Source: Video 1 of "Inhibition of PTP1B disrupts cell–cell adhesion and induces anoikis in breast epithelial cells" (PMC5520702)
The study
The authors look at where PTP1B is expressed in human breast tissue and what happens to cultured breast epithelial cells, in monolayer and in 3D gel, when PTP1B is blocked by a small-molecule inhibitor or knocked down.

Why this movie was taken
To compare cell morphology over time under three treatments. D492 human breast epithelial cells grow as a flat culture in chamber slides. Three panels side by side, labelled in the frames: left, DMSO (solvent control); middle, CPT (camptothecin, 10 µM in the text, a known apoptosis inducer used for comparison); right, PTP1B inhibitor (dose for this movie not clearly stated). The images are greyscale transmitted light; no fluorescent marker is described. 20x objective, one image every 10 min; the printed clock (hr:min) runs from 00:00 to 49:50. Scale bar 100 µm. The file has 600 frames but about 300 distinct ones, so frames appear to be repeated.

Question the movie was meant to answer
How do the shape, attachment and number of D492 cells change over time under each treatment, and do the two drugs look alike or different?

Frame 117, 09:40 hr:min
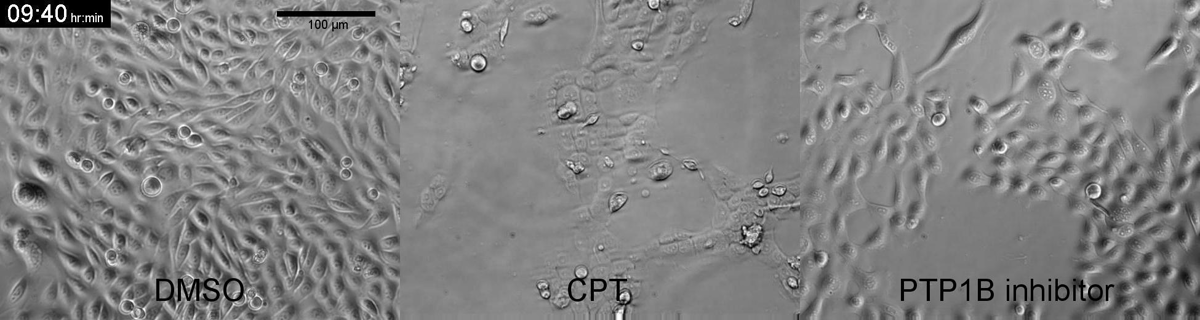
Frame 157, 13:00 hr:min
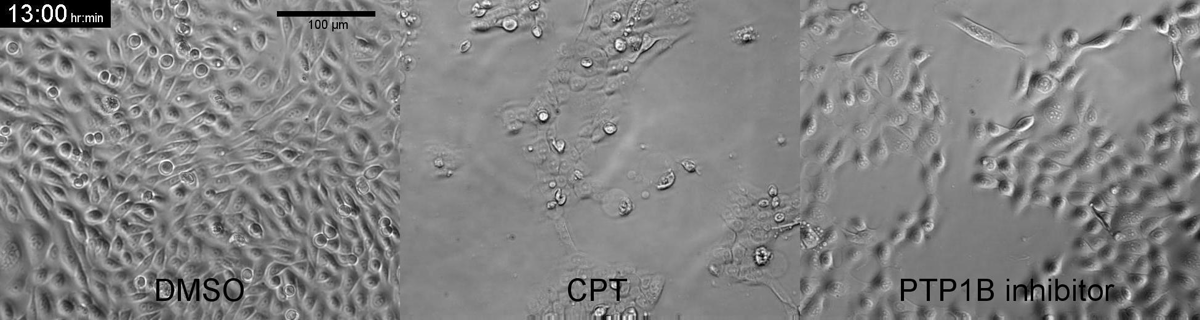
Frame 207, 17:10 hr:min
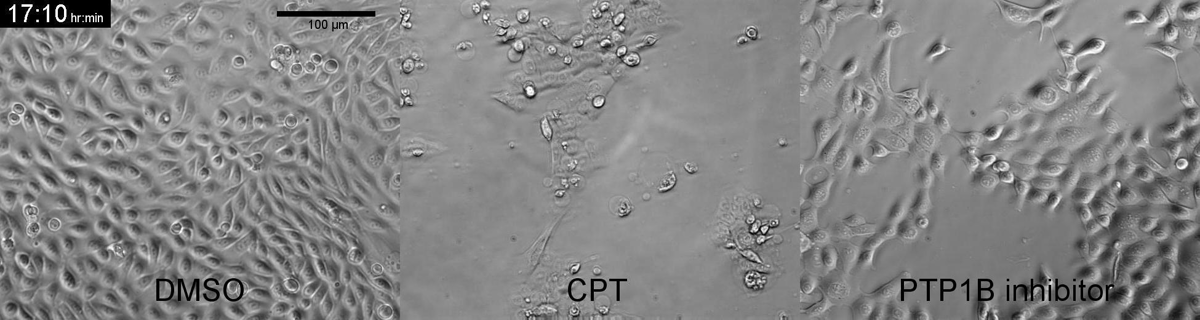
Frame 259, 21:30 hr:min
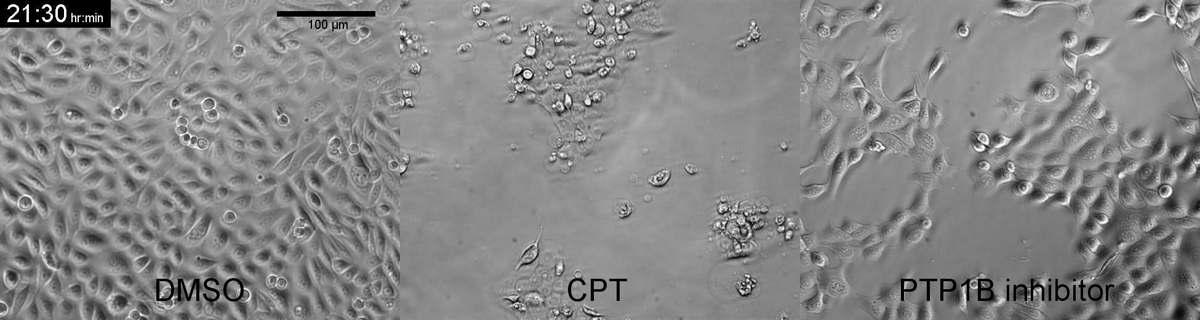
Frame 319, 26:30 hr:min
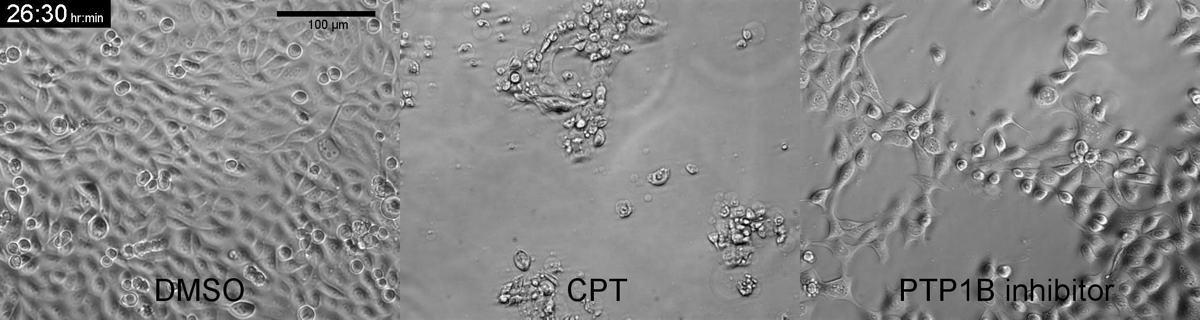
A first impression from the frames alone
Broad flat cells with many bright internal spots appear under the inhibitor and outlast most neighbours. Seen: from about 08:30, and more clearly by 13:00 to 21:30, several cells are flatter and larger than at the start, with many bright spots probably marking nucleoli or vesicles. The one beside the rod stays flat to about 45:00, long after neighbours bleb or round. Inference: before killing, inhibition may cause hypertrophic spreading, a senescence-like state or polyploidy, and this state may delay death. Transmitted light cannot separate enlargement from thinning.

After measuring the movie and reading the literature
Spotted flat cells: mostly old, not protected
Of six broad spotted cells followed in the drug-treated panel, three already showed their spots or large size within the first 3.5 hours, and the two that clearly grew broader during treatment were among the first to collapse, so the cells do not look like a drug-made survivor state.

The test that would settle this, cell area in an equally sparse DMSO culture, cannot be run: the control panel fills up and the only other movie shows 3D clusters. What follows is what one field can show.

D492 breast cells given a PTP1B inhibitor mostly round up over two days. The first reader saw broad, flat cells with many bright spots and proposed a drug-induced enlarged state that delays death. Such cells are there. I followed six.

Three of the six were in place early. The cell beside the rod is a large granular dome in the first frame and flattens at about 7-10 h; its spots then become easy to see. The eight-spot cell shows spots at half an hour, and the domed cell is large and spotted by about 2-3.5 h. The first two were traced by eye because automatic tracking failed. Two of the six did change. One carried spots by about 3.5 h but had an ordinary outline and broadened later; another looked ordinary until about 8 h and then became broad and spotted. The sixth could not be traced. Many-spotted giant cells also occur in the DMSO and CPT panels, though I did not count their frequency, so enrichment under the drug is not excluded.

Survival speaks against protection. The two cells that broadened contracted at 24-25 h, before all six ordinary neighbours whose times I could read. Those six are a small subset of 20 and were chosen alive at 20 h, so this is not a formal test. On the other side, the rod cell lasted to about 45 h and the edge cell to at least 48 h, longer than most of the six. Outcomes are mixed, not consistently late.

Pattern size in the upper sheet rises from 4.6 to 6.4 px and falls again, while the lower-right sheet stays flat. That fits local loosening of the sheet, but a drug effect on spreading is not excluded. Work on PTP1B-null cells points towards poorer spreading.

Whether the spots are nucleoli, and whether the large cells are polyploid, is untested. D492 carries E6 and E7, which makes it plausible; yet controls of another immortalised mammary line were near-diploid. The nearest paper describes giant minorities in tumour-derived lines. The source paper's text and the figures opened do not mention these cells; its stills of this movie point out rounded cells. I rate the finding as mostly ordinary, with a small open question about spread-then-collapse.

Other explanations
1) Drug-induced hypertrophy or senescence-like state that delays death. FOR: T2 and T3 broaden, upper-sheet pattern coarsens, fewer divisions in CFSE. AGAINST: 3 of 6 cells pre-exist; the two that broadened contracted first; the lower-right sheet shows no change. About 8%. Broadening caused by the drug but without protection: about 12%, not excluded because the needed sparse DMSO control is missing.
2) Passive spreading as neighbours leave or tension drops. FOR: local and transient. AGAINST: no direct test of crowding or tension. About 15% as the cause of all the change; also the likely second part of the mixture.
3) Visibility: spots stand out when a dome flattens. FOR: R's spots become clear as its dark shadow fades at 7-10 h. Cannot alone explain T3's larger outline. Contributes.

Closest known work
Nearest: PMC10380821 (opened; only its opening and abstract were returned): tumour-derived cell lines typically contain giant cells with enlarged or multiple nuclei, which may look senescent. Same kind of minority cell; differs in being cancer lines, with ploidy known there and unknown here. Left as new: only that look-alike cells are seen in D492.
PMC3167828 (opened, passages): D492 was made with E6 and E7; no giant cells in the passages read.
PMC4728310 (opened, passages): PTP1B-null cells are poorer at lamellipodia and adhesion during early spreading, opposite to drug-induced broadening; different cells and timing.
PMC2440349 (opened, passages): hTERT-HME1 mammary cells become polyploid with Pim-1; 40 of 40 controls near-diploid, so spontaneous polyploidy is not universal in immortalised mammary cells, which weighs against assuming it here.
Searches on PTP1B/PTPN1 and senescence found no match in the titles and openings shown.

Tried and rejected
My first claim that all these cells pre-existed: narrowed to 3 of 6 after back-tracking T2, T3, U and n21. My first claim that spot number is constant: dropped, since T2's count rises and the detector adds false hits. Automatic back-tracks of R and T1 failed, replaced by eye. n21's back-track is not trusted. DMSO pattern radius (2.0-7.0 px) is too unstable to serve as a control. A formal survival test was not run: only 6 of 20 neighbours gave a time and they were chosen as alive at 20 h. Duplicate frames were checked and not found.

